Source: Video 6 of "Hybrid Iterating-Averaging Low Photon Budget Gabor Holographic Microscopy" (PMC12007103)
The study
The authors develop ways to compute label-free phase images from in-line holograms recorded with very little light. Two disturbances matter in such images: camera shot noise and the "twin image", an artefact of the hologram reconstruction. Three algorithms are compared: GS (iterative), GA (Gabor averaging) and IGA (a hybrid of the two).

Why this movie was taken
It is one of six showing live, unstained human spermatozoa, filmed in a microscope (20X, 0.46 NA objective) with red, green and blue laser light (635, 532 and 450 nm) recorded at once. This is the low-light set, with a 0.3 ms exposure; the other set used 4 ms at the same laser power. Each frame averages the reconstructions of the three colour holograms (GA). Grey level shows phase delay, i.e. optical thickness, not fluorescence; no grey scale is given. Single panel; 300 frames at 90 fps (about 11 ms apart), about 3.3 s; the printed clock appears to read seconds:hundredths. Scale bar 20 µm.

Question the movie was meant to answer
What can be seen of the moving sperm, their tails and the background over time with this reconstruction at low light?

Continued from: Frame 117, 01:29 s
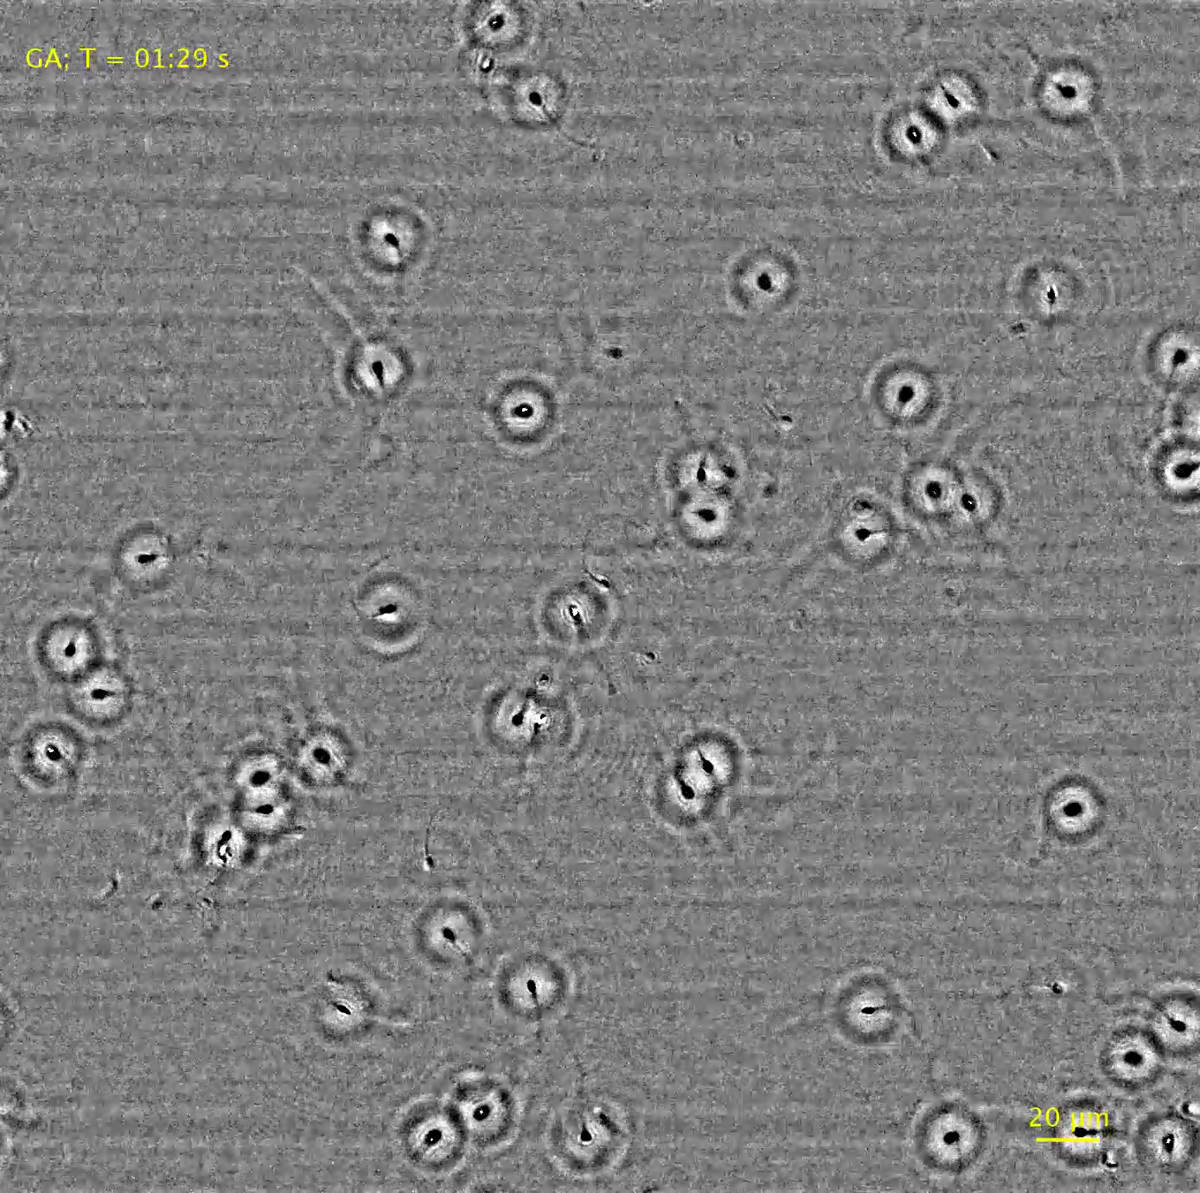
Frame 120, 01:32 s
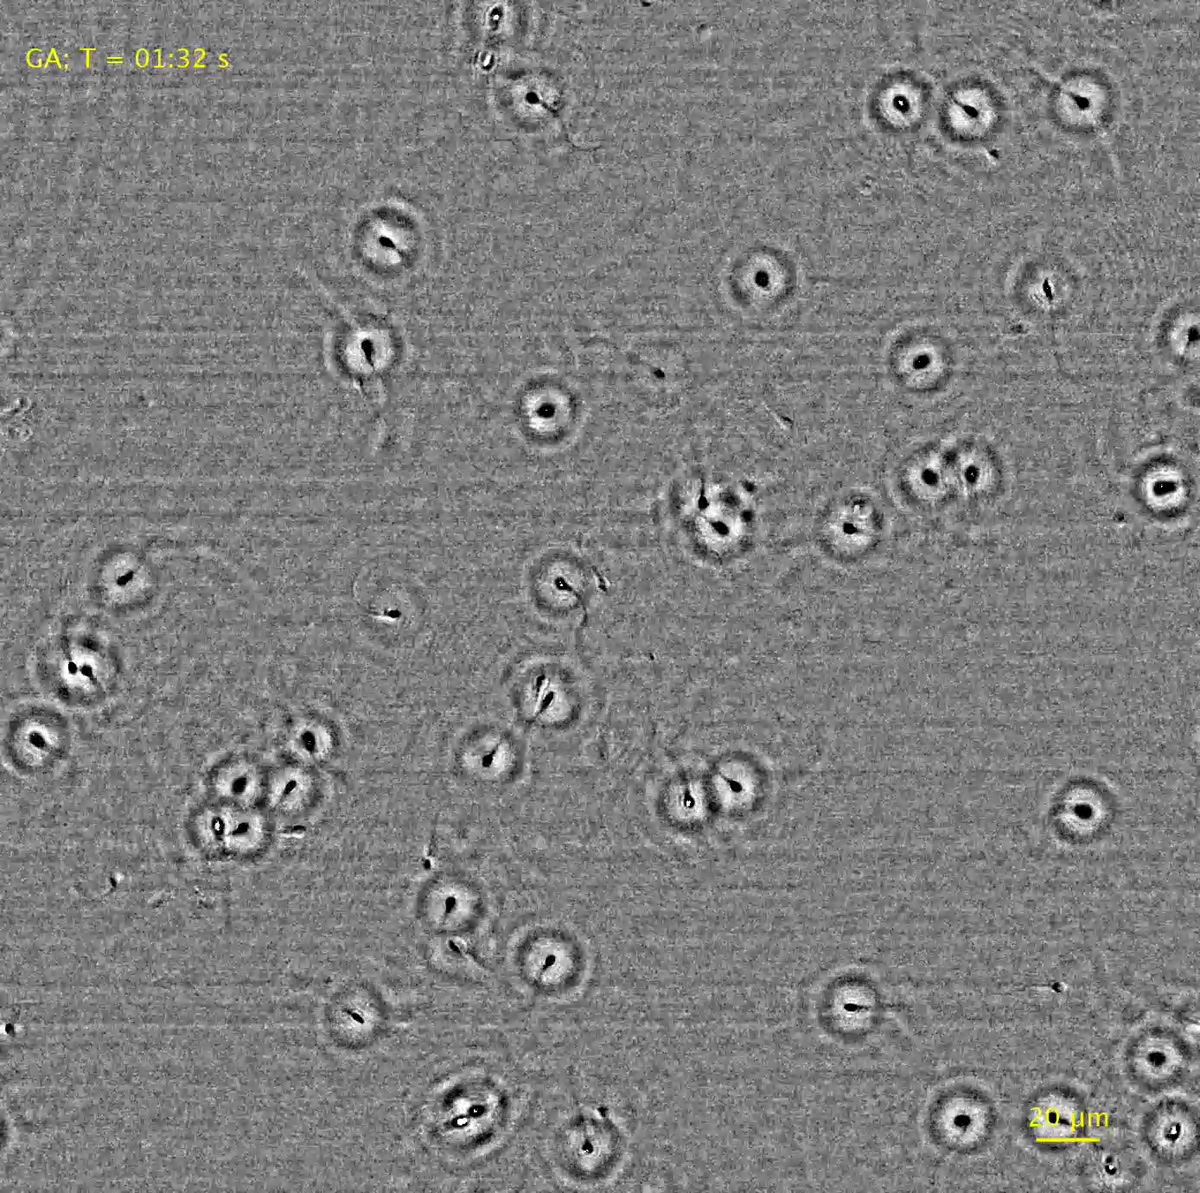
The sperm swim steadily, but the recording appears to skip time here. From 1:29 to 1:31 the heads barely advance and mostly rock; one in the close pair right of the lower centre swings by tens of degrees, as expected when passing flagellar bends push the head sideways. Then, in a single 0.01 s step, many swimmers sit 7–11 µm farther on. That would mean roughly 700–1,000 µm/s, far beyond human sperm. At their earlier 25–35 µm/s it corresponds to about 0.3 s of missing recording. Several tethered cells keep their places while swimmers move in different directions, so neither a stage shift nor bulk flow explains it. Earlier speeds hold only where the clock ran continuously.

Across the gap, two pairs close from about 16 to 5–7 µm at the left and bottom, while the pair whose head swung opens from 11 to 16 µm. Identities in the nearly head-on group are uncertain. One near-stationary cell left of centre loses its broad ring and shows a strongly curved tail, probably after changing depth or tilt.

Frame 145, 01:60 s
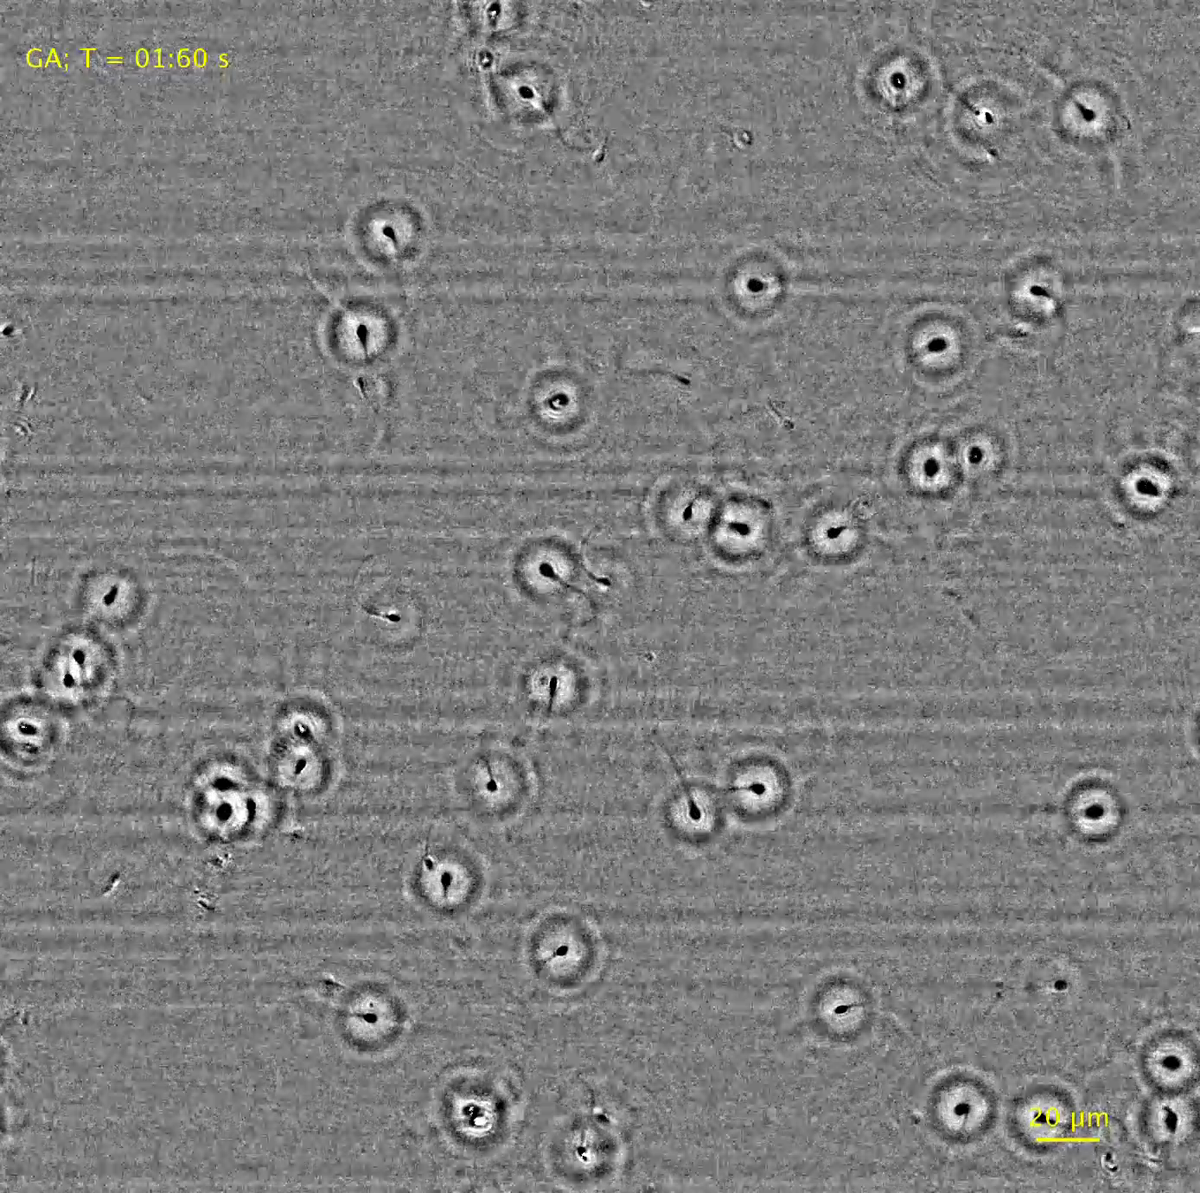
The sperm swim through this interval at an ordinary pace. Several heads advance 7–9 µm in 0.28 s (about 25–30 µm/s), by small steps and on different courses. Covering that distance takes many frames, which supports the earlier view that the single-step jump was missing recording.

Thrust and recoil show well in the swimmer just below centre. Its head advances about 8 µm while the visible tail base swings from side to side behind it. To its right, the head of one cell loses its bright centre within about 0.05 s, and a nearly straight tail about 25 µm long later shows behind it, probably because roll or tilt brought the flagellum into focus. That cell and its neighbour separate from about 15 to 21 µm, so their encounter was again temporary.

The bottom pair merges into one compact profile, consistent with overlap at different depths; binding cannot be judged. A ringless swimmer above centre travels about 8 µm with its tail trailing, confirming that missing rings do not mark tethering.

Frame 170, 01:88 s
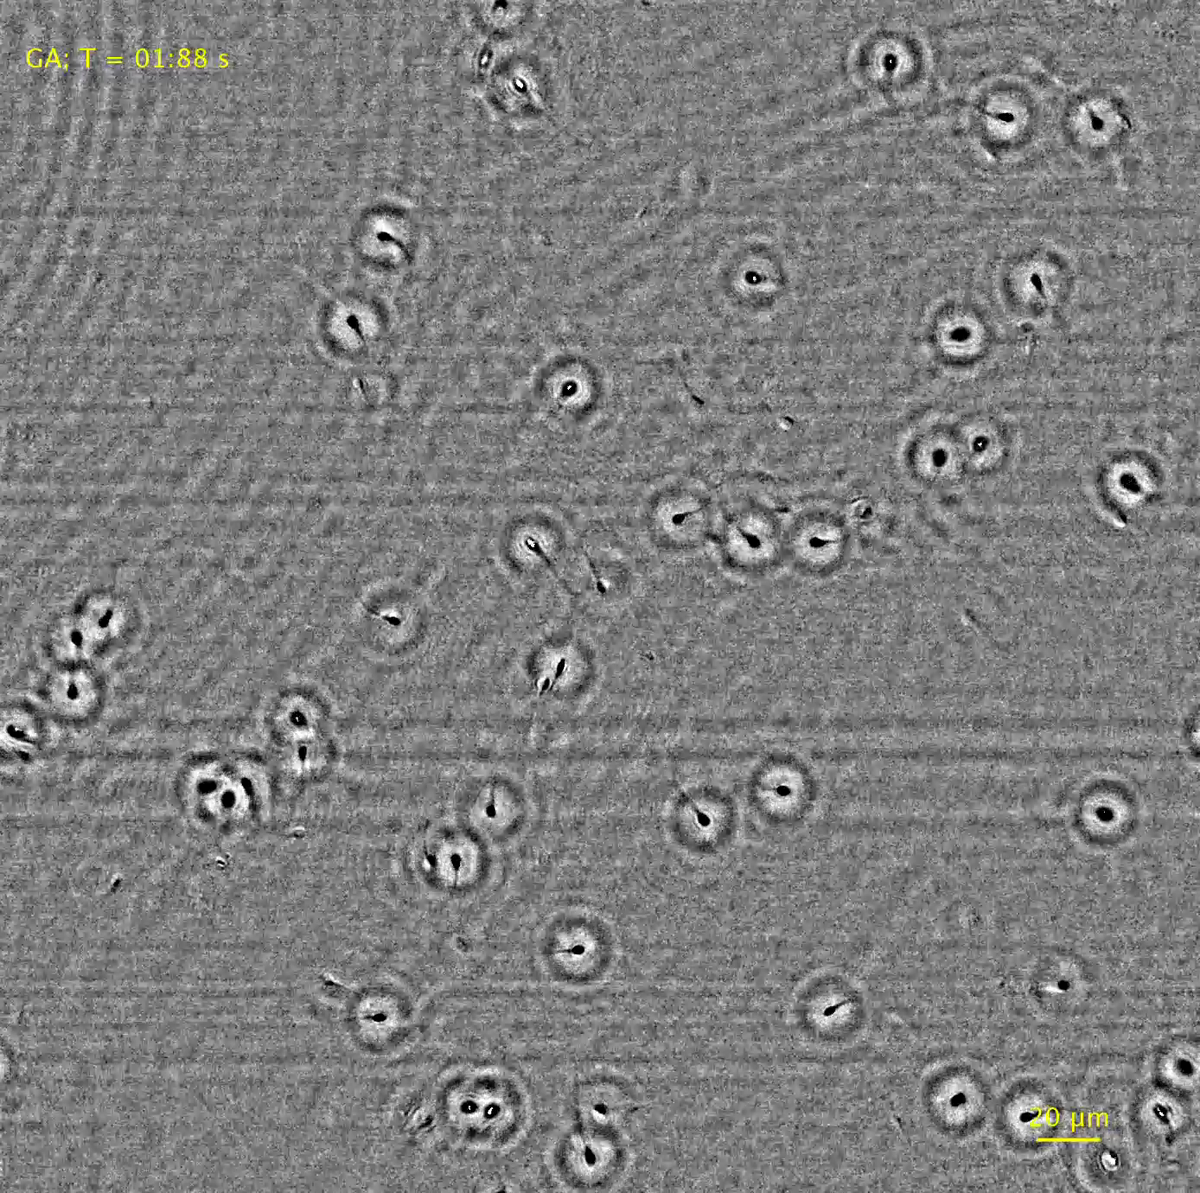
The sperm keep propelling themselves past one another, and the compact profile at the bottom resolves into two heads about 7 µm apart, so that merger was overlap, not lasting binding. At the left edge, another close pair opens from about 8 to 17 µm, and its upper member now nears a third cell. Below centre, two swimmers converge from about 33 to 20 µm, each with its tail trailing away from the other.

Flagellar recoil is clearest in the swimmer left of centre: its head swings by tens of degrees several times while advancing about 10 µm (35 µm/s). Its head ends with a bright centre, probably through roll or tilt. The neighbouring cell keeps its head fixed while its tail changes angle and curvature, still fitting an active axoneme on an anchored cell.

Just below that pair, a swimmer advances about 7 µm and a second head-like body becomes clear behind it, probably a stationary cell it had partly covered.

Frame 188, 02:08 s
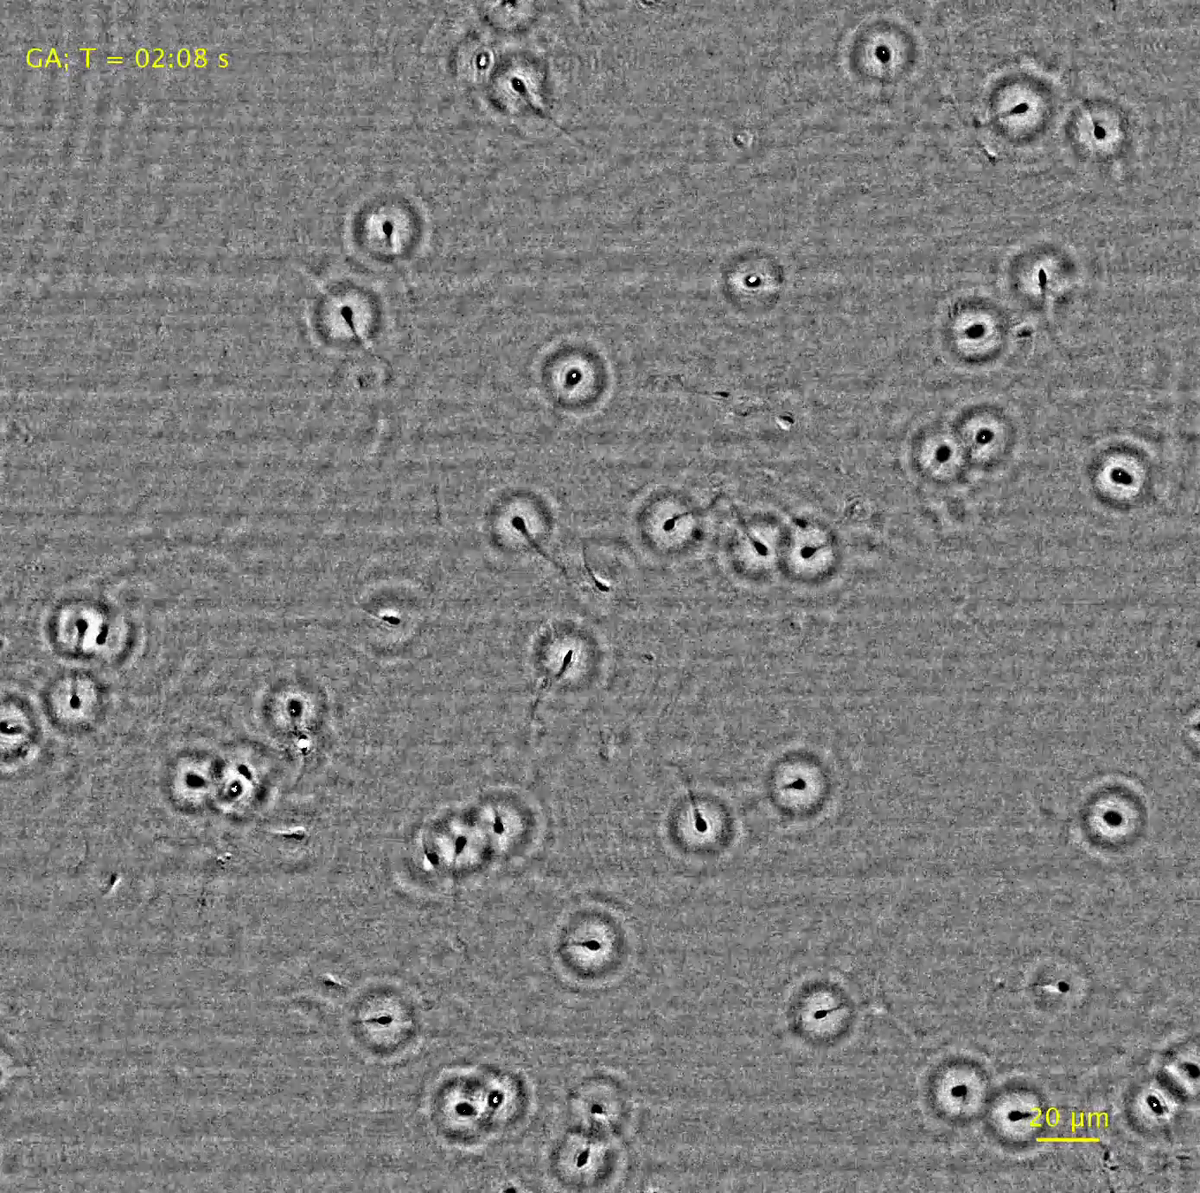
The sperm continue to cross paths as independent swimmers, some groupings loosening while others form. In the lower-left cluster, one head pulls away from its nearest neighbour, their spacing growing from about 7 to 13 µm. Below centre, the two converging cells close further, from about 20 to 13 µm, each driven head-first by a tail trailing away from the other. Two swimmers right of the middle also draw together, from about 21 to 15 µm.

The swimmer left of centre advances about 7–8 µm (near 38 µm/s) behind a head that stays bright-centred until late, then darkens, again fitting roll or tilt. Its neighbour's head stays put while its tail alternates between straighter and hooked, as expected if the axoneme keeps bending against an anchor.

Just below them, the head-like body holds its place as the swimmer moves about 4 µm onward, strengthening the view that it is a separate stationary cell or particle. Farther right, one head repeatedly swings as its tail changes angle, yet advances only about 2 µm: active bending does not always yield much progress.

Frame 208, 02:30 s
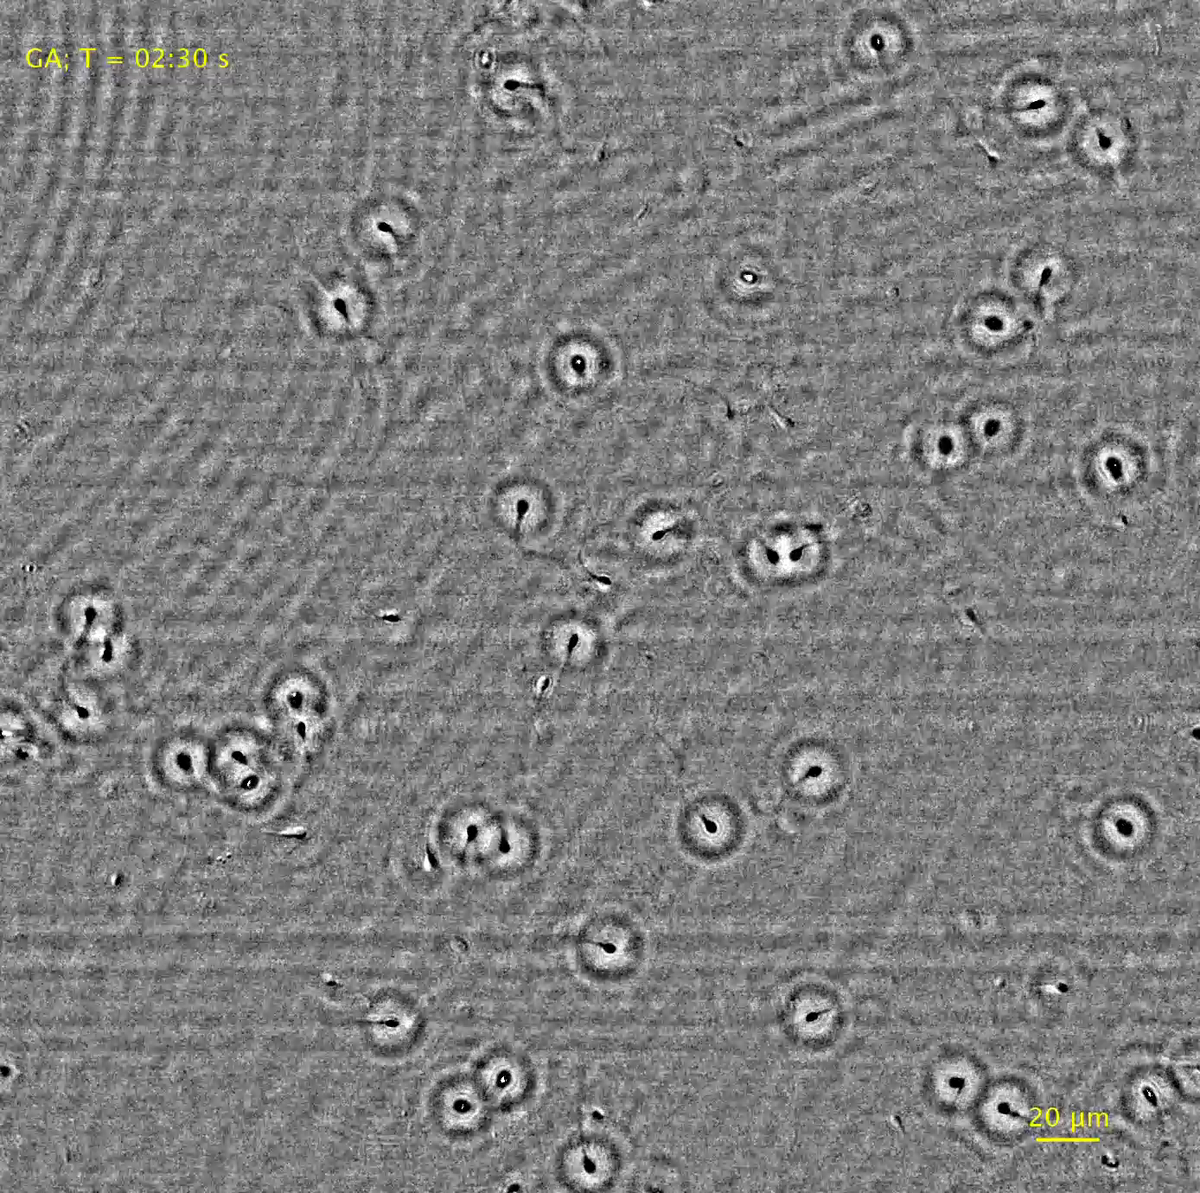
The sperm are still being driven past one another. Right of the middle, two swimmers close from about 15 to 7 µm, while the bottom pair opens from 10 to 16 µm. Below centre, the two converging cells come level about 11–12 µm apart and start to pass on different courses, so their approach did not end in binding.

The tailed swimmer left of centre shows how propulsion works: its head swings repeatedly by tens of degrees as the tail alternates between nearly straight and sharply bent, yet the cell gains only about 5 µm. Most sideways motion is therefore recoil from flagellar bends, with a small net advance left over.

In the lower-left group, a bright body turns into a dark, elongated head near 2:19 and moves about 5 µm. It is probably a sperm tilting or changing depth rather than debris.

Just below centre, a swimmer moves another 5 µm away from the head-like body, which stays put, confirming that the two are separate objects.

